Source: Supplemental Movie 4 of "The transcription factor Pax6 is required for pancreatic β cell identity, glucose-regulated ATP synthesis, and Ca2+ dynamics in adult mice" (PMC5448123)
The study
The authors delete the transcription factor Pax6 from pancreatic beta cells of adult mice, using tamoxifen and a Pdx1CreERT driver, and test what it does in gene expression, glucose sensing and insulin secretion. Cre-negative littermates also given tamoxifen are the controls.

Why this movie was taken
It belongs to the calcium imaging of intact isolated islets, here most likely from knockout mice. Islets are loaded with Fluo-2 (shown in grey, brighter when cytosolic calcium rises) and filmed by spinning disk confocal at 35-36 °C. Single panel. The printed label changes from G3 to G11, presumably 3 and 11 mM glucose. The stated calcium imaging rate is 0.5 Hz (one image per 2 s); about half of the file's frames are duplicates. No clock or scale bar is visible.

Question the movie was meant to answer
How does calcium in individual islet cells behave over time when glucose is changed, and how do the cells' signals relate to one another?

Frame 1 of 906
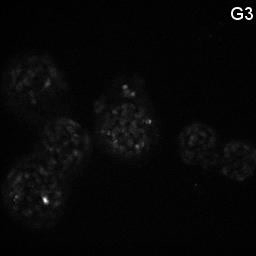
The beta cells of about six isolated islets, probably from mice whose adult beta cells have lost Pax6, are resting in low glucose. Each islet is a rounded micro-organ, mostly beta cells in mouse, with alpha and delta cells mainly toward the rim. Normally, beta cells take up glucose and metabolise it, the rising ATP/ADP ratio closes KATP channels, the membrane depolarises, and calcium enters through voltage-gated channels to trigger insulin release. Gap junctions, mainly connexin 36, couple neighbouring beta cells electrically, so a healthy islet tends to stay silent together at 3 mM and fire in coordinated waves at 11 mM. Pax6 maintains beta cell identity, so its loss could weaken any of these steps; the coming glucose rise tests whether cells respond and whether they do so together.

Now Fluo-2 is dim across most cells of every islet, as expected with KATP channels open and calcium channels largely shut, though dimness also depends on dye loading. One cell in the lower-left islet is far brighter than its neighbours, and a few in the central islet are moderately bright. They could be alpha cells, which are active at low glucose, isolated beta cells, or damaged calcium-overloaded cells; only their behaviour over time can help separate these.

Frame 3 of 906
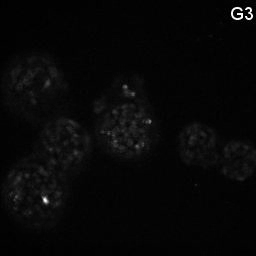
The islets stay at rest in 3 mM glucose: no cell clearly raises or lowers its calcium, and no wave crosses any islet. Because about half the file's frames are duplicates, this interval probably covers only one new image, roughly 2 s. The faint differences in Fluo-2 signal between cells are no larger than image noise.

The very bright cell in the lower-left islet keeps its signal while its immediate neighbours remain dim, so whatever holds its calcium or dye signal high is not visibly spreading to them. That does not yet show a loss of gap-junction coupling: an alpha cell or a dying cell would probably be poorly coupled to beta cells anyway, and resting neighbours with open KATP channels can absorb depolarising current from one active cell. Two seconds is also too short to tell a sustained calcium load from part of a slow oscillation.

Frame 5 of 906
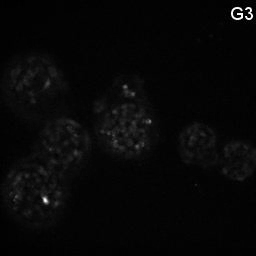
The islets remain at rest in 3 mM glucose over what is probably one new image, about 2 s, with one small possible exception. Fluo-2 stays low across most cells, which fits beta cells held near their resting potential by open KATP channels. So far, loss of Pax6 (if these are knockout islets) has not produced obvious islet-wide firing at low glucose, though only a few seconds have been sampled.

The very bright cell in the lower-left islet and the moderately bright cells of the central islet hold their level. A small spot beside the very bright cell brightens by about a third, more than the few-per-cent flicker of steady bright cells, so a single endocrine cell there may be giving a brief calcium rise. One image cannot establish it, and because the very bright cell itself does not change, it is not evidence that calcium is spreading between them. Fast spikes in an active alpha cell could be missed at this sampling rate, so a steady signal still does not separate activity from calcium overload or heavy dye loading.

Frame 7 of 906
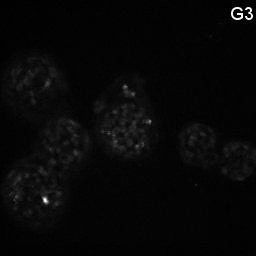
The islets are still resting in 3 mM glucose, and no islet brightens as a unit. One moderately bright cell at the edge of the central islet is the exception: its Fluo-2 signal has fallen by roughly a sixth since the start, while other bright cells in that islet hold steady. A selective decline suggests a single cell whose calcium is falling, or one that is losing dye or leaving focus, rather than bleaching of the whole field. The spot beside the very bright cell in the lower-left islet has slipped back slightly.

The very bright cell has now held its signal for roughly 6 s (if every second frame is a duplicate), with most neighbours still dim. A single brief calcium spike would probably have begun to decay by now, so sustained high calcium, repeated spiking blurred by slow sampling, or heavy dye loading fits better. A slow oscillation also remains possible, because in mouse islets these can last minutes. The quiet majority mainly provides a baseline; it cannot yet show whether their glucose sensing or coupling is intact, because 3 mM glucose normally keeps beta cells silent anyway.

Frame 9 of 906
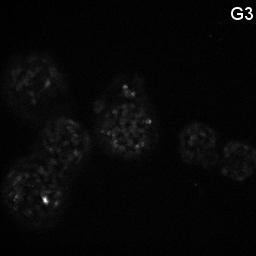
Most cells in the islets stay at rest in 3 mM glucose over what is probably one new image, about 2 s, and no islet brightens as a unit. The cell at the edge of the central islet that had begun to fade holds its lower level.

A small spot a short distance from the very bright cell in the lower-left islet brightens again, by about a third. It has now risen, slipped back and risen within a few images, by more than the flicker of steady cells, so a single endocrine cell is probably making brief calcium rises at low glucose. An alpha cell would fit, since in other mouse islets these cells show calcium oscillations at low glucose [PMC3471958], but a delta cell or a stray active beta cell is equally open, and at one image per 2 s the true shape of each rise is lost. The very bright cell holds its level and the tissue between the two stays dim, so nothing suggests that calcium or depolarisation is passing from one to the other.

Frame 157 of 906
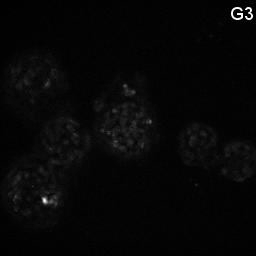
A small group of cells beside the very bright cell in the lower-left islet is raising its calcium together while glucose is still at 3 mM, for the second time. The same group pulsed about 100 s earlier, a little under 1 min into the movie, and was back near baseline within roughly 10-15 s. This time it brightened within about one new image (roughly 2 s) and is still up. So fast and shared a rise fits depolarisation opening calcium channels in a few electrically coupled cells, or a local signal such as released ATP. A cluster of alpha or delta cells is also possible. The rest of the islet stays dim, so the activity is local.

The very bright cell did not change during either pulse, so adjacency does not show that it triggered them. After about 2.5 min its steady signal favours sustained calcium load or heavy dye loading; alpha cells elsewhere typically oscillate at low glucose.

No islet has fired as a whole, but a few cells in the upper-left and farthest islets have flickered briefly, so low-glucose quiet is not absolute. The edge cell of the central islet has faded to the level of its neighbours, and most islets have dimmed slightly, probably by bleaching or focus drift.

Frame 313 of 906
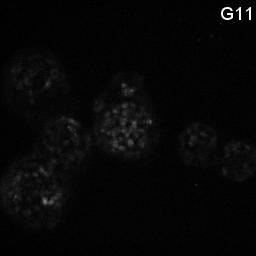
Beta cells of the central islet are pulsing calcium after the switch to 11 mM glucose, and recruitment has come in stages. Within about 10-20 s of the label change, mainly the lower half of this islet began sharp pulses about 8 s apart. They ran for nearly a minute and stopped; after roughly 50 s of quiet, a pulse 14 s ago involved both halves. The present rise is smaller and patchy, over about a third of the islet. This fits cells reaching the KATP-closure threshold at different times, with excitation spreading further once most are metabolically ready, as proposed for mouse islets in slices [PMC3554663]. ATP/ADP and voltage are not shown.

The farthest islet has also been firing brief, growing pulses, recently about every 20 s, and is simply between pulses now. A patch of upper-left cells stayed high for about 10 s near a minute after the switch. The other far-side islet and the lower-left islet's touching neighbour have barely responded, so delay differs between islets. The small lower-left group fell silent within about 10 s of the last note and now rises again.

The very bright cell has lost nearly half its signal, fastest 65-100 s after the switch. Glucose quieting an alpha cell could fit, as could dye loss, injury or focus drift.

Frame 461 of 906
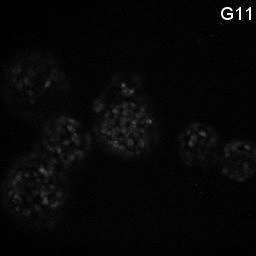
Beta cells in every islet have now fired calcium pulses in 11 mM glucose, many cells within an islet rising and falling together. In the central and lower-left islets the pulses are typically about 8 s apart and come in clusters: the central islet has completed two since the last note, separated by about a minute of quiet. In the seconds before this image the lower-left islet peaked, its touching neighbour and both far-side islets brightened about one new image later, and the central islet was already fading. The islets thus pulse out of step, arguing against a shared focus or compression artefact. Probably each has its own rhythm of electrical bursts, shared through gap junctions, with calcium pumped out between bursts.

The nearer far-side islet and the lower-left islet's neighbour joined last, roughly 2.5-3.5 min after the switch, so their dimness was a delay, not lost glucose sensing. A patch of upper-left cells behaves differently: it has stayed high for several seconds to about 16 s at a time on several occasions and is silent now, while many cells around it change little.

If these are knockouts, Pax6 loss has not abolished glucose-triggered calcium entry or coupling, though unrecombined cells could contribute, and 2 s sampling limits which leaders can be identified.

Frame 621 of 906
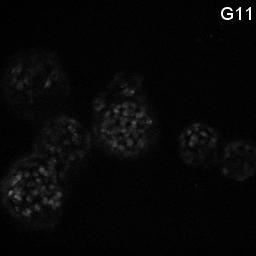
After about 2.5 more minutes in 11 mM glucose, the beta cells still fire recurrent calcium pulses in clusters, with different islets usually peaking at different moments. In the latest cycle nearly all visible cells of the central islet brightened within about one new image, then faded over several seconds. That fits a burst of calcium entry shared through gap junctions, followed by slower clearance, probably by pumps into the ER and out of the cell. As the central islet faded, the lower-left islet fired after about half a minute of quiet, while its neighbour and the farthest islet stayed low.

Recruitment within an islet is not perfectly simultaneous. Cells at the lower-left islet's outer edge brightened just before the rest, suggesting that excitation spreads. The small lobe beside the central islet rose about one image after the main body this time, but it has more often peaked in the same image and also fires pulses of its own, so it looks like a partly coupled neighbour rather than a fixed follower.

The patch of upper-left cells has had several further high-calcium episodes of several seconds to about 18 s, though much of that islet changes little, perhaps from poor focus, weak dye loading or a weaker response. If these islets lack Pax6, intercellular coordination is substantially retained.

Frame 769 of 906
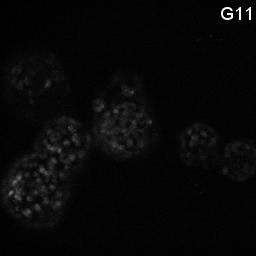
About 2.5 minutes further into 11 mM glucose, the beta cells keep pulsing calcium with no clear run-down. Glucose metabolism is therefore probably still holding KATP channels mostly closed, while bursts of calcium entry alternate with pauses as calcium-activated potassium current builds and calcium is pumped away. The lower-left islet has faded and refired within roughly 6 s, so these are fast pulses that 2 s sampling only coarsely resolves; about 40 s of near-silence separated its last cluster from this one.

In the latest cycle the central and lower-left islets brightened in the same image, and the lower-left islet's touching neighbour followed one image later; lower-left and neighbour are both high again now. The neighbour has often fired with or just after the lower-left islet and almost never just before it, so the pair may be linked by contact or a diffusible signal, although the neighbour also pulses alone. The central islet's flank lobe brightened after the main body, but it had also fired twice while the main body was quiet, so a simple conduction delay does not explain its timing.

The upper-left patch has had three more longer high-calcium episodes and is quiet now. If these are knockouts, rhythmic, shared calcium entry persists for minutes without Pax6, though insulin secretion could still be impaired.

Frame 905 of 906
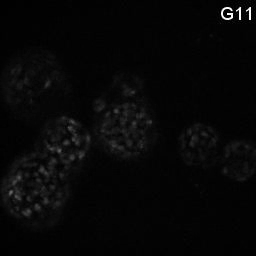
The beta cells are still firing shared calcium pulses in 11 mM glucose more than two minutes later, so excitation and clearance remain balanced without obvious run-down. Since the last note the central and lower-left islets each finished a cluster, paused for about a minute and started again. In the latest cycle, roughly 8 s long if frames are duplicated as stated, the central islet flared within about one new image and dimmed over the next few. The lower-left islet then rose, and its touching neighbour rose with it or slightly later and is still high as the lower-left islet begins to fade.

The neighbour's tendency to fire with or just after the lower-left islet has recurred, so a link by contact is more plausible than coincidence. Simple conduction from the central islet is unlikely, because the neighbour lies between the two yet does not fire before the lower-left islet; similar independent rhythms could keep that order. The central islet's flank lobe fired about one image before the main flare this time, so it has no fixed lag.

The upper-left patch last fired about a minute ago, in shorter, weaker pulses than before, and the far-side pair change little in this cycle. If these islets lack Pax6, many cells retain glucose-triggered, coordinated calcium entry; only comparison with controls can show whether it is weakened.

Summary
Beta cells convert glucose metabolism into calcium entry: closed KATP channels depolarise the membrane, calcium channels open, and gap junctions share the excitation. At 3 mM glucose most cells stayed quiet (times assume roughly 1 s per file frame). The exceptions were one persistently bright lower-left cell, a small group beside it that pulsed twice for about 10 s (near 1 and 2.6 min), and scattered flickering cells.

After the switch to 11 mM at 3 min, islets joined one by one. Part of the central islet pulsed within 10-20 s and the whole islet from about 5 min; the farthest islet gave small pulses within about a minute; the last islets joined 2.5-3.5 min after the switch. Pulses about 8 s apart then formed clusters of roughly 30-95 s, separated by about 35-60 s of quiet. Cluster starts were mostly 80-110 s apart in the central islet and, after the first, 110-135 s apart in the lower-left islet, continuing to the end at 15 min. Fast pulses probably reflect cycles of calcium entry and potassium current; slower metabolic rhythms may set the clusters. Neither voltage nor ATP/ADP was shown.

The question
The movie answers this partly. Raising glucose turns mostly silent islets into pulsing ones. Within the central islet nearly all measured cells rise and fall together, and most do in the lower-left islet and its touching neighbour, which fits gap-junction coupling. Coordination is incomplete: the early central response recruited mainly half the islet, and in the upper-left islet a patch of cells shows repeated high-calcium episodes, many 8-18 s long, while many others change little. Different islets usually peak at different moments.

In the paper's other calcium movie, inferred to be the control, four of five islets rise within about 10-40 s of the label change into a plateau held for minutes, and brief dips appear later in two. Here an early sustained plateau is missing and onset is staggered. If the genotypes are as inferred, Pax6 loss would change the form and timing of the response without abolishing coordinated calcium entry. Genotype and recombination are not shown, and two fields of islets cannot establish the difference.

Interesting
1. Fast pulses are nested within clusters recurring every 1.5-2 min. Combined glycolytic and ionic rhythms have been proposed for such mixed patterns in mouse islets [PMC2793028]. I am confident of the pattern, less of its cause. Imaging calcium with ATP/ADP or a glycolytic reporter, while holding KATP channels open or closed, would test it.

2. The bright cell dims slowly from around the switch and fastest 65-100 s after it, before its own islet's beta cells pulse, and shows no clear pulses afterwards. An alpha cell inhibited by glucose is possible, but its steady signal at 3 mM is unlike the oscillations usual in alpha cells [PMC3471958], so dye loss or injury remains possible. Confidence in its identity is low. Returning to 3 mM, applying adrenaline, then staining for glucagon would help.

3. The lower-left islet's touching neighbour fires with it or one image later in 27 of its 40 detected pulses, about twice the number expected by chance, and just before it only once. It also fires alone. Contact or a shared signal could link them; similar rhythms could mimic this. The central flank lobe, by contrast, has no fixed lag: it often fires with the main body but also alone. Faster imaging, separating the islets, gap-junction block and stimulation of one islet would test this.

